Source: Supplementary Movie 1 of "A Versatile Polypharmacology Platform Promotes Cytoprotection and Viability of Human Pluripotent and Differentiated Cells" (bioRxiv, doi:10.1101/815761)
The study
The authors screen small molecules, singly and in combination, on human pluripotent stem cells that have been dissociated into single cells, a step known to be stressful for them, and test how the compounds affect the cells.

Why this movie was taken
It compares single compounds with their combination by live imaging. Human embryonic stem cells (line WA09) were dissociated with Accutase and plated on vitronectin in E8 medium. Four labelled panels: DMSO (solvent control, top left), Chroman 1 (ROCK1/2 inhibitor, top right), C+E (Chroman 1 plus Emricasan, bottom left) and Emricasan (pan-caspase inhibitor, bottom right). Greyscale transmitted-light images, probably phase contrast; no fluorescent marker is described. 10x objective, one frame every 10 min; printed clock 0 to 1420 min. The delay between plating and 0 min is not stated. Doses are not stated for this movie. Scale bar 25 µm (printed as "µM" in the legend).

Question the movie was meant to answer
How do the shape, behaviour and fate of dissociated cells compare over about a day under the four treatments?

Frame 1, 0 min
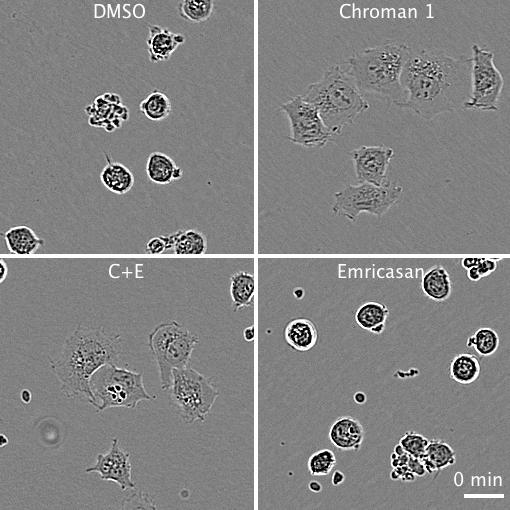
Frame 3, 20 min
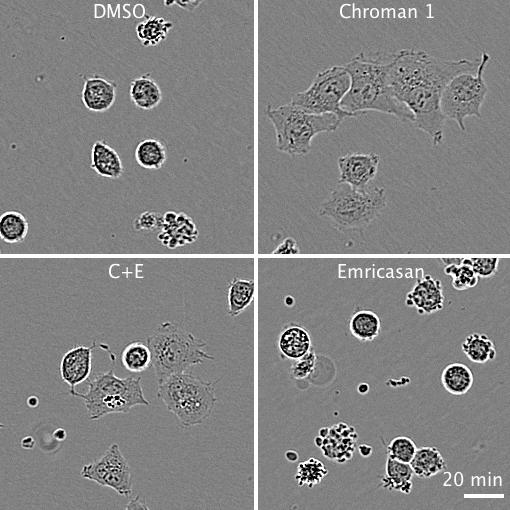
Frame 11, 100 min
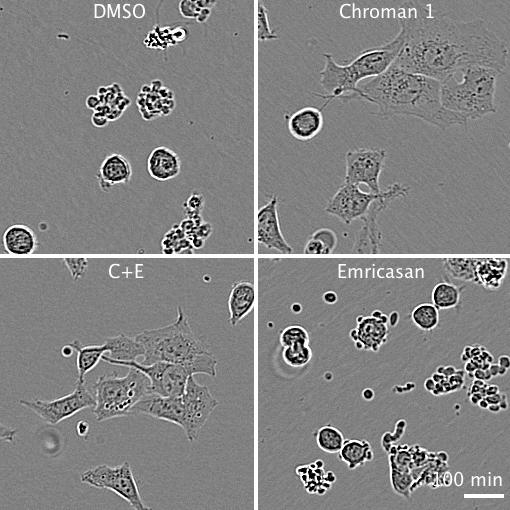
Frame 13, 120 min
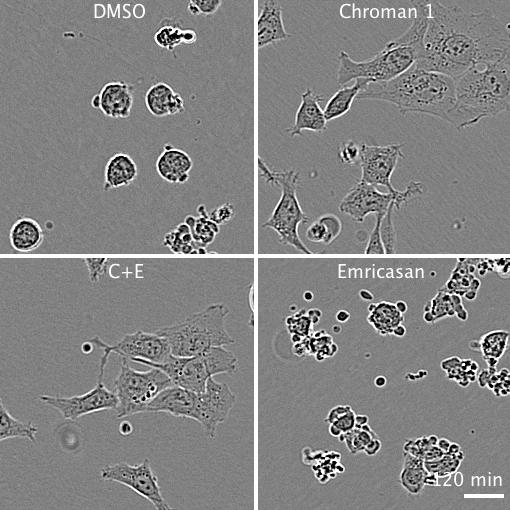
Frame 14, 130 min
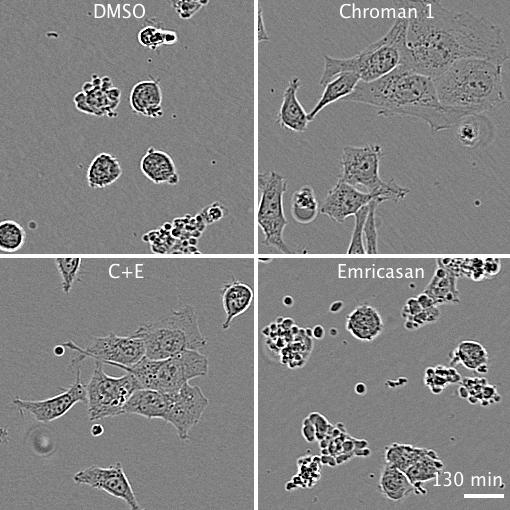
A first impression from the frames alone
Cells alternate between whole-surface blebbing and calm or flat states for nearly a day without dying. The frames show clusters covered in blebs, then smooth or flat, then blebbed again, often within 10-40 min and as late as 1380-1420 min. Touching cells can be in opposite states (130 and 440 min), so a bath-wide cause is unlikely. Dissociation-induced Rho-ROCK blebbing is established, but it is usually treated as an early phase ending in attachment or death. Inference: with caspases blocked, contractility may behave as a bistable or excitable cell-autonomous system in which adhesion and contraction suppress each other.

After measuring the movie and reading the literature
Stem cells stop and restart blebbing for hours
In one movie, clusters of dissociated human stem cells given only a caspase blocker repeatedly switched between being covered in membrane blisters and being smooth or flat, but three of four untreated cells did the same until they died, so the blocker seems to lengthen the behaviour rather than create it.

What cannot be tested here comes first. The movie has no Rho, myosin, caspase or viability signal, one field per treatment and no sister movie, and most objects are clusters. It can show that blebbing stops and restarts, not why, and not that single cells do it throughout.

The source authors report that human embryonic stem cells given only a caspase inhibitor kept blebbing, failed to attach and eventually died (Fig. 2f). The movie shows something less uniform. All five Emricasan clusters that could be followed stopped and restarted blebbing after 160 min. For the four hand-labelled clusters, a classifier that had not seen the cluster counted 3 to 12 restarts. The cleanest is the right-hand one: blebbed to 710 min, smooth at 720, blebbed at 760, flat 1310-1380, blebbed at 1390. After 1200 min, two of three evaluable clusters restarted; the third flattened and stayed flat. The lower cluster is then clipped and the lower-left one has become rounded bodies.

Focus and stage jitter do not explain it, although the debris focus test is secure only to about 870 min. Full independence between clusters does not hold: there is weak shared timing (0.088, p about 0.02), and two clusters restart together at 1390 min. Division explains some smooth rounds. Some cells in the panel do die.

The decisive control is in the same movie. Three of four untreated DMSO cells restarted blebbing five to seven times before dying; the fourth did not. Early blebbed fractions were the same, 35% of object-frames in DMSO and in Emricasan, and zero with Chroman 1 alone or combined. So caspase block does not create the switching. The simplest account is that it keeps cells alive while ROCK-dependent blebbing comes and goes. The first reader's 'with caspases blocked' emphasis is therefore weakened. Bistability or excitability fits but is untested.

The nearest paper I opened, PMC6414319, shows that early blebbing in these cells is caspase-negative, myosin-driven and ends on attachment, in one-way sequences over four hours. What remains new is reversibility: repeated bouts, some after 20 hours. Figs 2, 7, S8 and S19 of the source do not plot it. The 2010 study most likely to have seen prolonged blebbing was not reachable, so absence from print is not established.

Next test: isolated cells imaged every 10-20 s with a RhoA sensor, adding and removing ROCK inhibitor during a bout.

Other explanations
1. Caspase block creates the switching: contradicted by 3 of 4 DMSO cells; 5%.
2. Focus, jitter or display artefact: no relation to debris sharpness (secure to ~870 min), jitter or background noise; 2%.
3. Shared trigger (bath, temperature, stage): NOT fully excluded. Mean correlation of changes between clusters 0.088, circular-shift p 0.018-0.023; still 0.078, p=0.037 without the last 50 min; size of changes alone shows none (0.017, p=0.31). Upper-mid and right resume together at 1390 min. 10% as main cause, perhaps 35% as a small contributor.
4. Division: accounts for some calm rounds, not spread flat states of 30-80 min; 10% as main cause.
5. Sparse sampling of fast blebs: single blebs last ~30 s in print, so bouts under 10 min are missed; whole-surface calm over 3-8 consecutive frames is not produced this way.
6. Cluster composition: merging, overlap and clipping probably inflate the lower and lower-left counts.
7. Late flattening of the left cluster: slow attachment or degeneration; undecided.

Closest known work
Nearest, opened: PMC6414319 (Weng 2018). Same: hESC dynamic blebbing, caspase-negative, myosin-dependent; cells pass from blebbing to round or attached, and 12% attach, detach and bleb again. Differs: sequences are one-way within 240 min, the second blebbing is apoptotic, and no caspase inhibitor or repeated bouts appear in the passages read. Left as new: repeated reversible bouts, and restarts after 20 h under caspase block (2 of 3 evaluable clusters).

Others: PMC4585647 (opened by keyword): hPSC time-lapse, no hit for 'bleb'. PMC10787008 (opened by keyword): only a citation of Ohgushi 2010, which was not reachable and may already describe prolonged blebbing with caspase inhibitor (a recalled lead, untested). Abstract only: PMC4802415 (Rac1-PAK-RhoA bistability), PMC11378911 (excitable Rho in local retractions), PMC7380942 (Rho/Rac waves).

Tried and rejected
Fixed-threshold segmentation lost clusters, and raw standard deviation separated states poorly. Outline solidity failed to find DMSO cells that are plainly blebbed, so its null is void. A first debris focus test was placed on empty background and is void; repeated in a check, secure to frame ~88. Threshold sensitivity: 7-18 switches at 0.15/0.85 against 9-27 at 0.3/0.7; upper-mid falls from 12 to 8 when scored by a classifier that never saw it. No regular period: dwells 10 to hundreds of min. Wholly independent clusters: not upheld (weak synchrony). A guessed PMC id opened an unrelated paper.

